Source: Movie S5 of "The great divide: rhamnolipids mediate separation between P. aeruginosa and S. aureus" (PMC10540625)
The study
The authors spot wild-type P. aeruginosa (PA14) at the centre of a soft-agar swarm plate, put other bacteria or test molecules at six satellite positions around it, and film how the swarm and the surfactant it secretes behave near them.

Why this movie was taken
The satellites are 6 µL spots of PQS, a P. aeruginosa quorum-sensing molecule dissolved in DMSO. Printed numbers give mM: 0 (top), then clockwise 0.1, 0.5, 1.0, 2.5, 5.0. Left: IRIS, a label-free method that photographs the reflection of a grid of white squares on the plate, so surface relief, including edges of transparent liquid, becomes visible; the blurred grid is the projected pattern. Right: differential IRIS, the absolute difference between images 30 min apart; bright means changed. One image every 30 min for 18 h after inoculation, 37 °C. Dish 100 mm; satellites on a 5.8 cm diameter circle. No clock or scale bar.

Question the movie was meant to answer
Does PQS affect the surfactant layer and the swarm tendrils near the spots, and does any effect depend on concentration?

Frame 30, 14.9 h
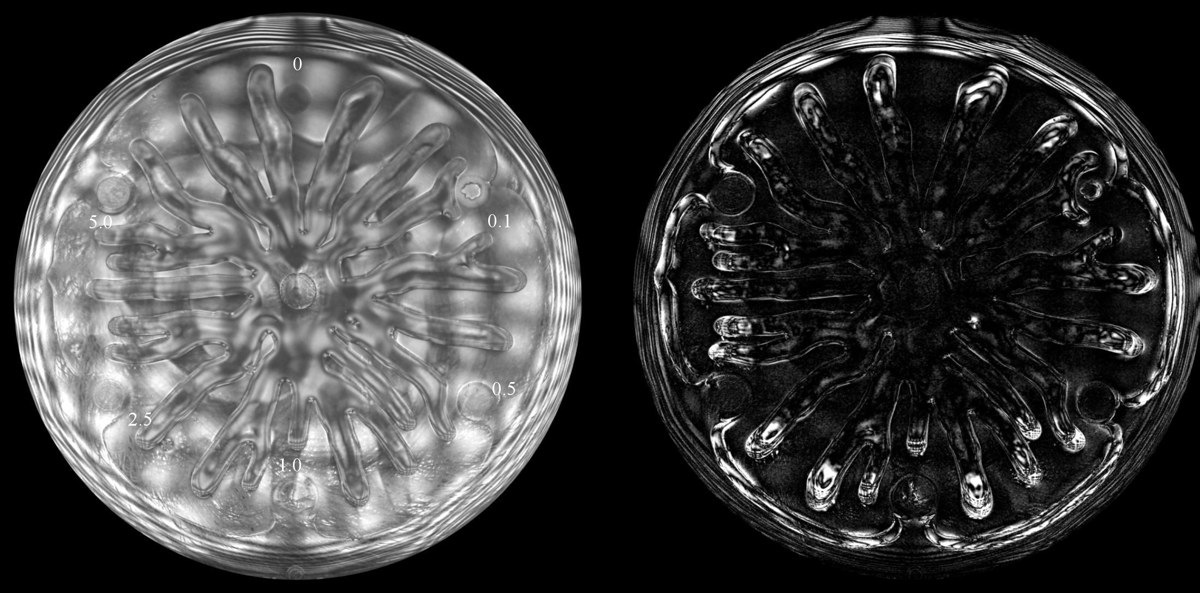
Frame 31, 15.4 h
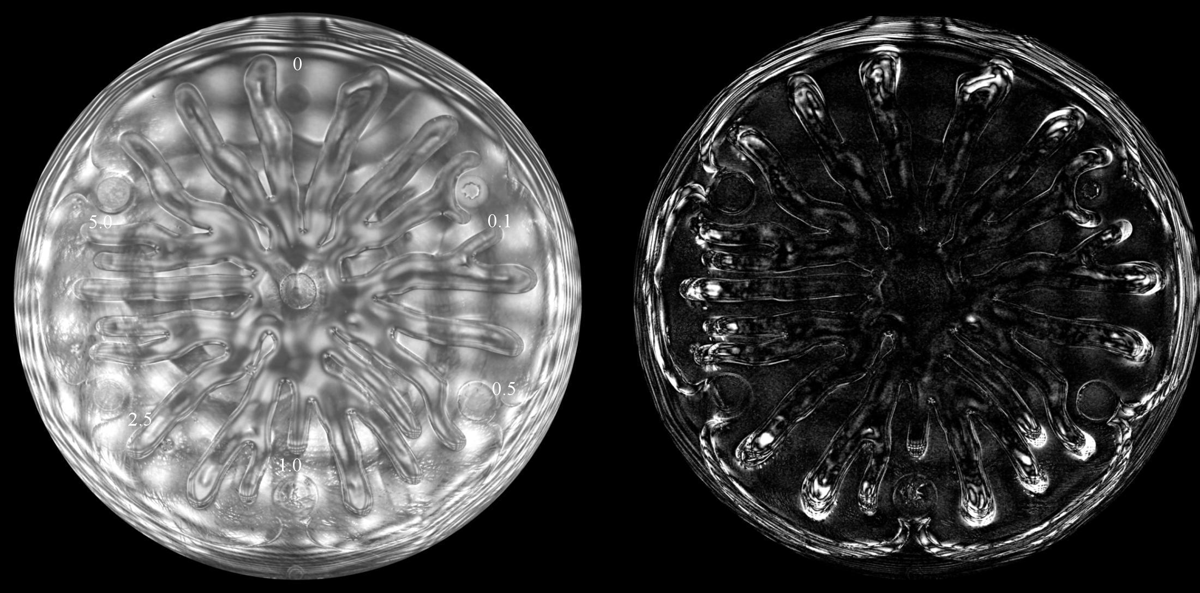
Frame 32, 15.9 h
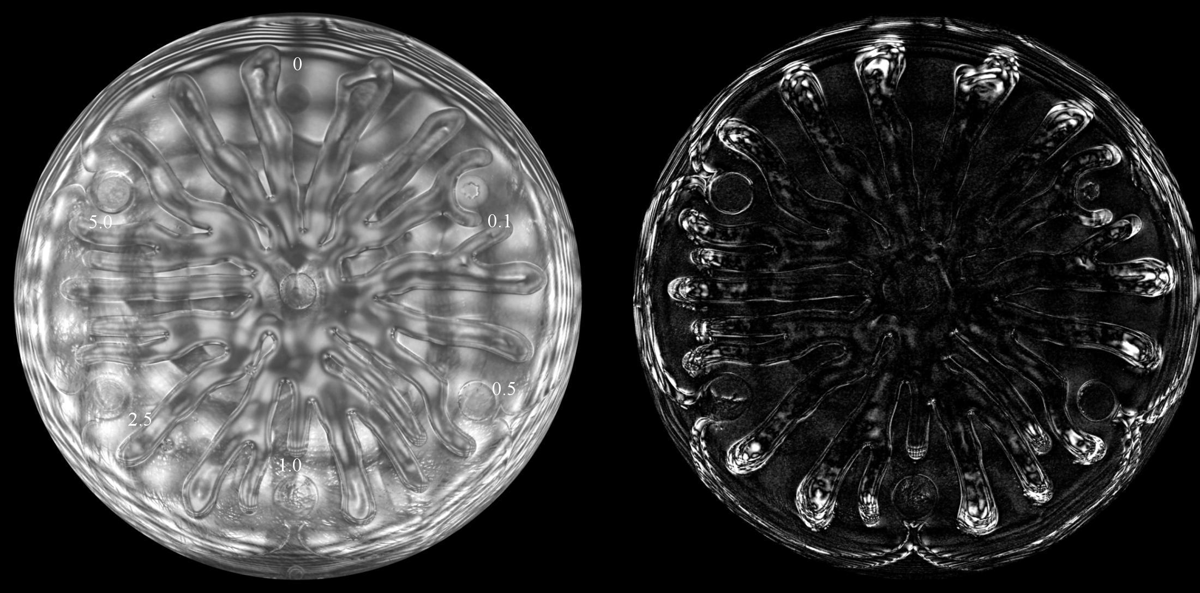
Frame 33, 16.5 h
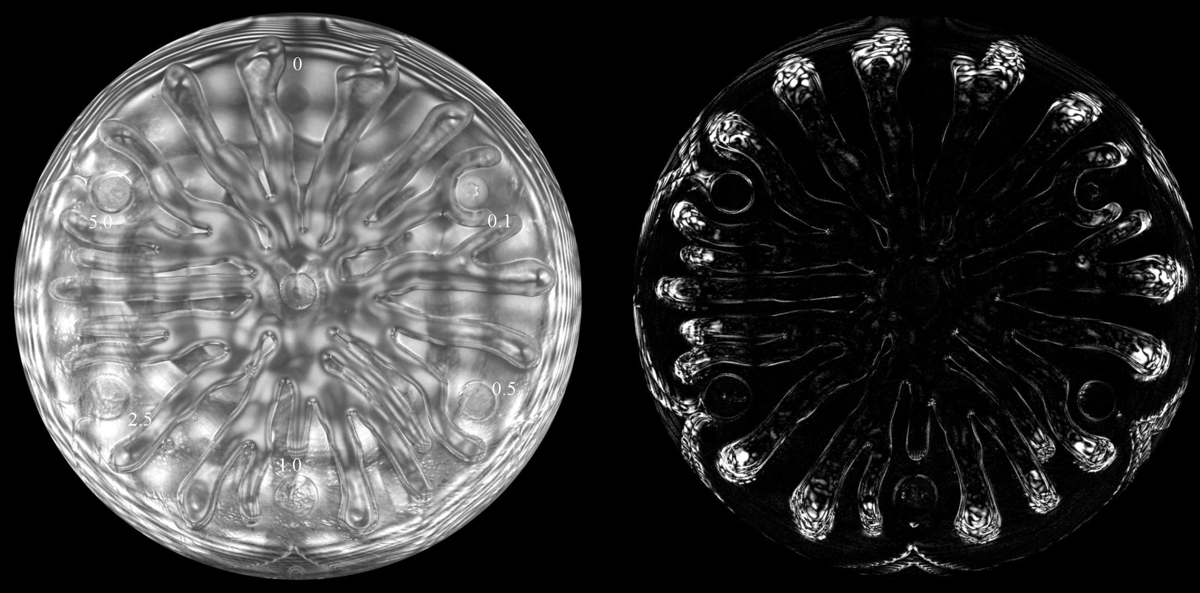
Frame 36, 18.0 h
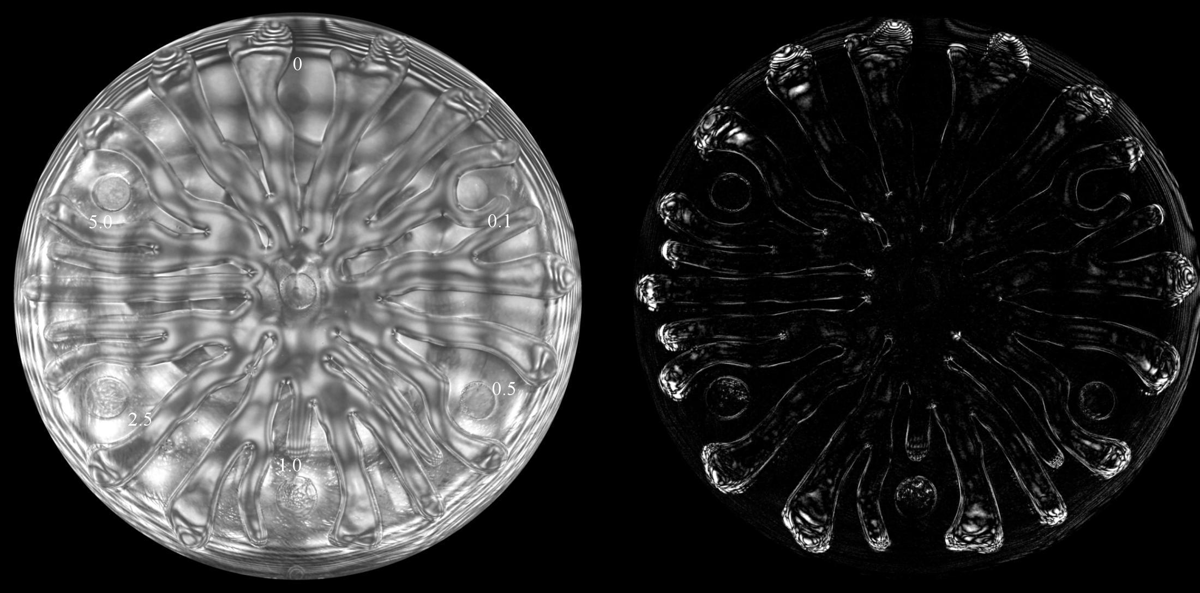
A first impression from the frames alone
Tendrils keep clear of the higher-dose PQS spots even after the surfactant film has closed around them. Seen: by 16.5-17.5 h the film has rejoined beyond every spot. The nearest arms still stay about 1.5 mm from 0.5 mM and 2-3 mm from 1.0-5.0 mM, while branches practically touch 0.1 mM and one arm runs within about 0.5 mm of the control. A moving film edge therefore cannot be what holds the cells back at this stage. Inference: cells may sense a diffused PQS halo, the film or gel beside the spot may stay altered, or the arms may keep a path set earlier by the deformed film. Clearance seems to level off above about 1 mM, as expected if little more PQS dissolves.

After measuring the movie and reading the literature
Swarm arms freeze where they bypassed PQS spots
Swarm arms do end 1-2 mm clear of the four stronger PQS spots on this one plate, but all 8 flanking arms had passed the spots while the surfactant film was still open there and barely moved sideways afterwards, just like arms beside no spot, so the late gap does not show that something other than the film holds the cells away.

First, what could not be tested: there is one PQS movie, one spot per dose, no receptor mutant and no PQS placed after the film had passed. What first turned the arms is therefore undecided. The question answered is narrower: does the late gap show that something other than the film is holding the arms?

It does not. At 18 h the gap is real on this plate: 1.4, 2.1, 1.8 and 1.4 mm at 0.5, 1.0, 2.5 and 5.0 mM, against 0.4 mm at solvent and contact at 0.1 mM. All four high-dose gaps on the spot circle (10.4-12.7 mm) exceed all 16 spot-free gaps (up to 6.1 mm), and 3 of 360 rotations match. The solvent gap (8.4 mm) exceeds them too, and no arm aimed at that spot, so the control is weak.

The timing decides the argument. At frame 31, 8 of 8 flanking arms had passed the spots while the film was still open behind 4 of 4 of them; it closed at about frames 33-35. From frame 33 to 36 the 8 edges moved 0-0.4 degrees (at most 0.2 mm), the same as 4 of 4 edges beside no spot; the method recovered an injected 1 degree shift in 4 of 4. A lasting gap is what any laid-down arm leaves. That the film notch steered the arms is inferred. Arms keep clear of PDMS at 6 of 6 spots by eye, but in the tobramycin and S. aureus movies some arms approach satellites late, so paths are not always final.

The dose claim is not supported. Above 0.5 mM there is no order here, and in the paper's replicates, digitised by eye, mean radius is 4.5, 4.9, 5.4, 4.5, 4.4 mm from 0.1 to 5 mM (Spearman -0.20, p = 0.48). This also counts against the step between 0.1 and 0.5 mM on this plate. The printed area-radius correlation of 0.88 falls to 0.30 without the zero-dose points.

One arm is left over. Heading straight at 1.0 mM, it slowed and stopped about 2.1 mm short at about frame 32, and stayed there after closure, while another narrow arm not facing a spot advanced. It had nearly stopped before closure and sits between larger neighbours, so it is a lead only.

The source paper reports the repulsion, shows these arms, including the short head-on one, in Figs 6A and S6C, an endpoint plate in S2B, and leaves sensing open. What is new is the timing, which makes the finding ordinary.

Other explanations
1. Lasting PQS halo, or altered gel or film beside the spot, still acting after closure: about 17%. For: the only head-on arm that reached a high-dose spot without turning halted 2.1 mm short (1 of 1); contact at 0.1 but at 0 of 4 spots >=0.5 mM; in S6 a comparable arm reaches its colony. Against: one arm between larger neighbours; its halt (about frame 32) precedes closure at that spot (about frame 33); no dose trend in the paper's replicates. Untested: sensing.
2. Ordinary arm spacing alone: about 4%. Against: 4 of 4 high-dose gaps (10.4-12.7 mm) exceed 16 of 16 spot-free gaps. For: the solvent gap does too (8.4 mm).
3. Imaging or annotation artefact: about 4%. Spots distort the reflected grid, scale is uncertain; but edges agree between frames 33 and 36. Frame 26 is an exposure jump, outside the window used.
4. Dose-graded clearance levelling off through solubility: not supported.

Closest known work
Nearest opened: PMC10540625 (source): same plate, film deflection and arm repulsion by PQS, sensing left open. New here: only the timing (8 of 8 arms past before closure, then immobile) and the one arrested head-on arm.
PMC10327653 (Kasallis 2023, opened passages): tips and film edge advance together (r = 0.99); PQS alters film flow and arm direction. Nothing on persistence after closure.
PMC10540860 (review, opened passages): arms repel neighbours; PQS and, less, HHQ repel arms; PqsR a possible sensor. No timing test.
PMC6832071 (Bru 2019): could not be opened; known only as cited by these for PQS repelling arms.
No hit in four searches described clearance persisting after the film rejoined; titles and openings only.

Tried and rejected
Automatic tip tracking from frame differences failed for most arms because film and rim changes passed the threshold; it was usable only for the 139.5 degree arm, and the 1.0 mM head-on tip was read by eye from enlarged frames. Edge matching before frame 33 is unreliable for some arms, which were still arriving or widening (for example 2.6 degrees at the 0.5 mM arm and -2.0 at 2.5 mM in frame 32), so only frames 33-36 are used for immobility; passage before closure rests on the images at frame 31. The differential panel matches frame f+1 minus f (correlation 0.89-0.93), so closure was dated from the left panel. Rejected: spacing alone, dose plateau.

